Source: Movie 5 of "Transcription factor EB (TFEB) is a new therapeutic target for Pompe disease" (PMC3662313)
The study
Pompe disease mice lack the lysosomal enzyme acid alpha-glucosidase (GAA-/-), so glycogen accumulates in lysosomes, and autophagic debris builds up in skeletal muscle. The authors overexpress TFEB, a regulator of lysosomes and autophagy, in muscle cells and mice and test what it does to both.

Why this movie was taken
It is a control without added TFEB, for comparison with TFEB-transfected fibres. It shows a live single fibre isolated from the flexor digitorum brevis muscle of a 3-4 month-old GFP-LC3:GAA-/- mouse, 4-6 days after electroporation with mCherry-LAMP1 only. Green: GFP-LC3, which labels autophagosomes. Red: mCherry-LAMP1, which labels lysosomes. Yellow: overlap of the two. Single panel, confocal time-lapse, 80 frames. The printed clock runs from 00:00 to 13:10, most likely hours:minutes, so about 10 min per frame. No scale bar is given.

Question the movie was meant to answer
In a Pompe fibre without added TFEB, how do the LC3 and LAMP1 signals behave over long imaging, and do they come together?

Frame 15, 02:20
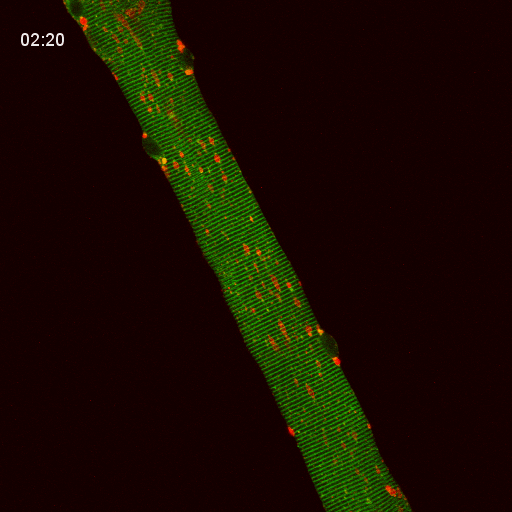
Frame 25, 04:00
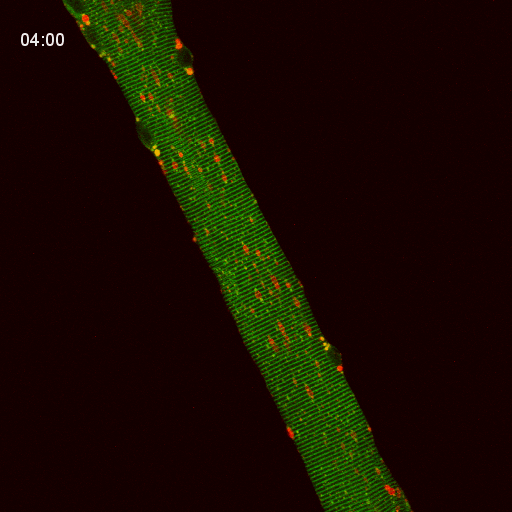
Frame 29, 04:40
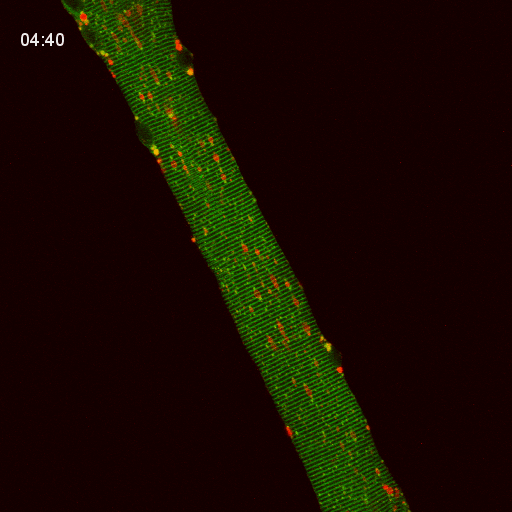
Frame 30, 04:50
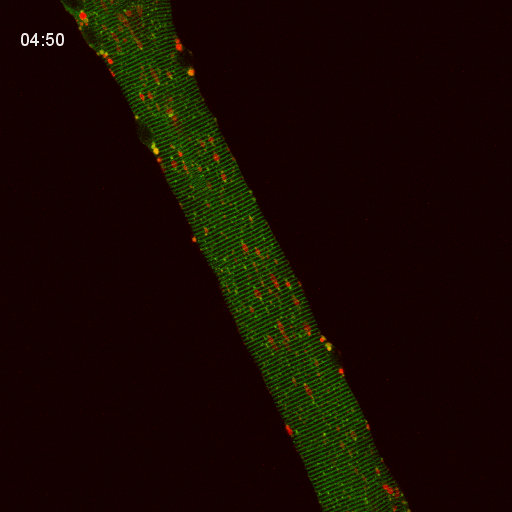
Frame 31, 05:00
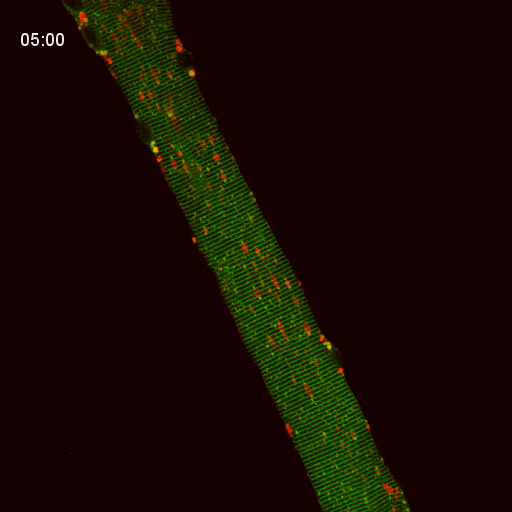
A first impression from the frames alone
Lysosomes that stay in place gain LC3 over hours; LC3 may be conjugated directly onto them. Seen: bodies that are LAMP1-rich early keep the same lattice position and become LC3-rich by about 09:40-13:10, and some look rounder. The order runs from LAMP1 first to LC3 later. A classical autophagosome starts with LC3, gains LAMP1 and then loses GFP. Known: stressed or swollen single-membrane endolysosomes can receive lipidated LC3 directly on their cytosolic face through V-ATPase and ATG16L1, without an autophagosome. Inference: this route would explain three things together: gain without travel, GFP that is never quenched because it faces the cytosol, and LC3 filling whole lysosome profiles. The notes considered only docking and fusion. Autophagosomes forming next to lysosomes remain a strong alternative.

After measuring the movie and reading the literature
Pompe muscle lysosomes gain LC3 in place
In one living Pompe-disease muscle fibre, 32 of 77 lysosomes that barely move slowly acquired the autophagy marker LC3 over hours, which the authors already describe as autolysosome formation; the movie cannot show whether LC3 is attached directly to the lysosomes or delivered by autophagosomes.

No test here can separate direct LC3 conjugation from autophagosome delivery: the movie has no block of either route and no electron microscopy. What follows is a confirmed observation with an open mechanism, from one fibre.

The first reader was right about what happens. LAMP1 bodies held between myofibrils become LC3-positive over about 13 hours without travelling. After drift was removed (residual about 1 px), green inside 77 early lysosome outlines rose from 0.92 to about 1.22 times the local level, while identical outlines placed elsewhere stayed at 1.00-0.96. The rise is selective: 32 of 77 gained more than 0.3 and 19 hardly gained, some of which may have left focus. Bleed-through is excluded because bright red bodies start with no green excess. Red fading makes the colour change look larger. Rounding is seen in only 3 of 6 bodies measured.

The effect is strong in 1 of 4 other movies (TFEB Movie 6, 2 to 85% of red objects enriched), weak in control Movie 2 (0 to 12%) and build-up Movie 4, and almost flat in Movie 7.

The arguments offered for direct conjugation do not discriminate. Autophagosomes forming beside a fixed lysosome also give gain without travel. Unquenched GFP fits the reported acidification defect in some Pompe lysosomes. Whole-profile filling fits luminal delivery. An edge-weighted LC3 ring is seen in 1 of 6 profiled bodies, and there a polar spot came first.

The reader's refuting test, a separate spot before gain, is clearly met in 2 of 6 bodies followed frame by frame, and one Movie 6 spindle lights up at its ends first. It is not met in the other 4. Most strong gainers rise gradually (15 of 21), the lysosomal signal leads free puncta (half-rise at frame 37 versus 56), and gain is lower where puncta are dense (rho -0.28). These count against simple fusion of the visible surge, but the timing indices are built differently and local normalisation biases the spatial test. I put autophagosome docking and fusion at about 52% and direct conjugation at about 20%.

The paper describes stress-induced surges in such movies, shows a frame of this one as Fig 5A with 'a number of autolysosomes', and reads co-localisation as fusion. It gives no per-lysosome order or timing in the passages read. Direct conjugation to damaged lysosomes is known in cultured cells within minutes; searches returned none in Pompe muscle. The finding is real and largely in the source; only the in-place timing adds to it.

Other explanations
1. Direct LC3 conjugation to the lysosome (CASM), about 20%. FOR: gain in place, gradual in 15/21, no clear preceding spot in 4/6, ahead of free puncta; 1 of 6 profiled bodies has edge-weighted LC3 (late green 101 at centre, 130 at 3 px, 63 at 8 px, while red is highest at the centre). AGAINST: preceding spots in 2/6; the other 5 of 6 profiles peak at the centre, though most are too small to resolve a rim; damage-induced CASM in cultured cells appears in <12 min (PMC10561555), whereas onset here is staggered over hours; 19/77 lysosomes hardly gain. No perturbation exists.

2. Lysophagy, a phagophore wrapping a damaged lysosome, about 10%. FOR: polar spot then ring on the round body. AGAINST: 1 of 6 bodies only, no damage marker, and it would look like rival 1 or like clustered autophagosomes.

3. Apposed but unfused puncta below resolution, about 15% as the main account, and likely contributing elsewhere. FOR: lysosomes are only a few pixels wide. AGAINST: green comes to match whole lysosome profiles, notably in one Movie 6 spindle.

4. Chance overlap, bleed-through, focus or drift, <3%. AGAINST: shifted masks do not gain. Red fading explains part of the hue shift only.

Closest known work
Nearest: PMC3662313 (source, opened by passages). Same fibre, same co-localisation, interpreted as fusion. Left as new: only the per-lysosome time course (32/77 gain in place) and its lead over free puncta, in one fibre.
PMC4135233 (review from the field, opened by passages): GFP-LC3:GAA-KO fibres with mCherry-LAMP1, fusion essentially absent in build-up areas over hours; acidification defect in a subset of lysosomes. Differs: about build-up regions, whereas this fibre has no obvious build-up.
PMC11118179 (opened by passages): Pompe autophagy review, defective acidification of a subset of enlarged lysosomes; the keyword search returned no passage on CASM.
PMC10561555 (opened by passages): direct ATG8 conjugation to damaged lysosomes in cultured cells in under 12 min. Same LAMP1/LC3 overlap; differs in cell type, trigger, speed and proof of mechanism.
PMC5813257 (ATG16L1 WD40), PMC11361636 (CASM overview), PMC10481663 and PMC12128658 (TECPR1 route): search abstracts only, not opened.
My searches returned no paper showing CASM in Pompe muscle; they cover only openly licensed titles and abstracts.

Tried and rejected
Chance overlap with the growing field of green puncta: rejected by shifted masks. Red bleed-through: rejected because bright red bodies start at or below local green. Colour change from red fading alone: rejected, green itself rises, although red does fade. Persistence of GFP as evidence for cytosolic LC3: rejected, reported acidification defects explain it too. LC3 filling the profile as evidence for direct conjugation: rejected, it also fits luminal delivery or unresolved structures. Step-or-ramp fitting gave a mixture and did not decide. Gain did not depend on lysosome area (rho=-0.02). A first cross-movie script returned nothing and was rewritten. Not run, for want of calls: a matched-threshold test of the lysosome lead, and a frame-by-frame count of preceding spots for all 21 strong gainers against random places.

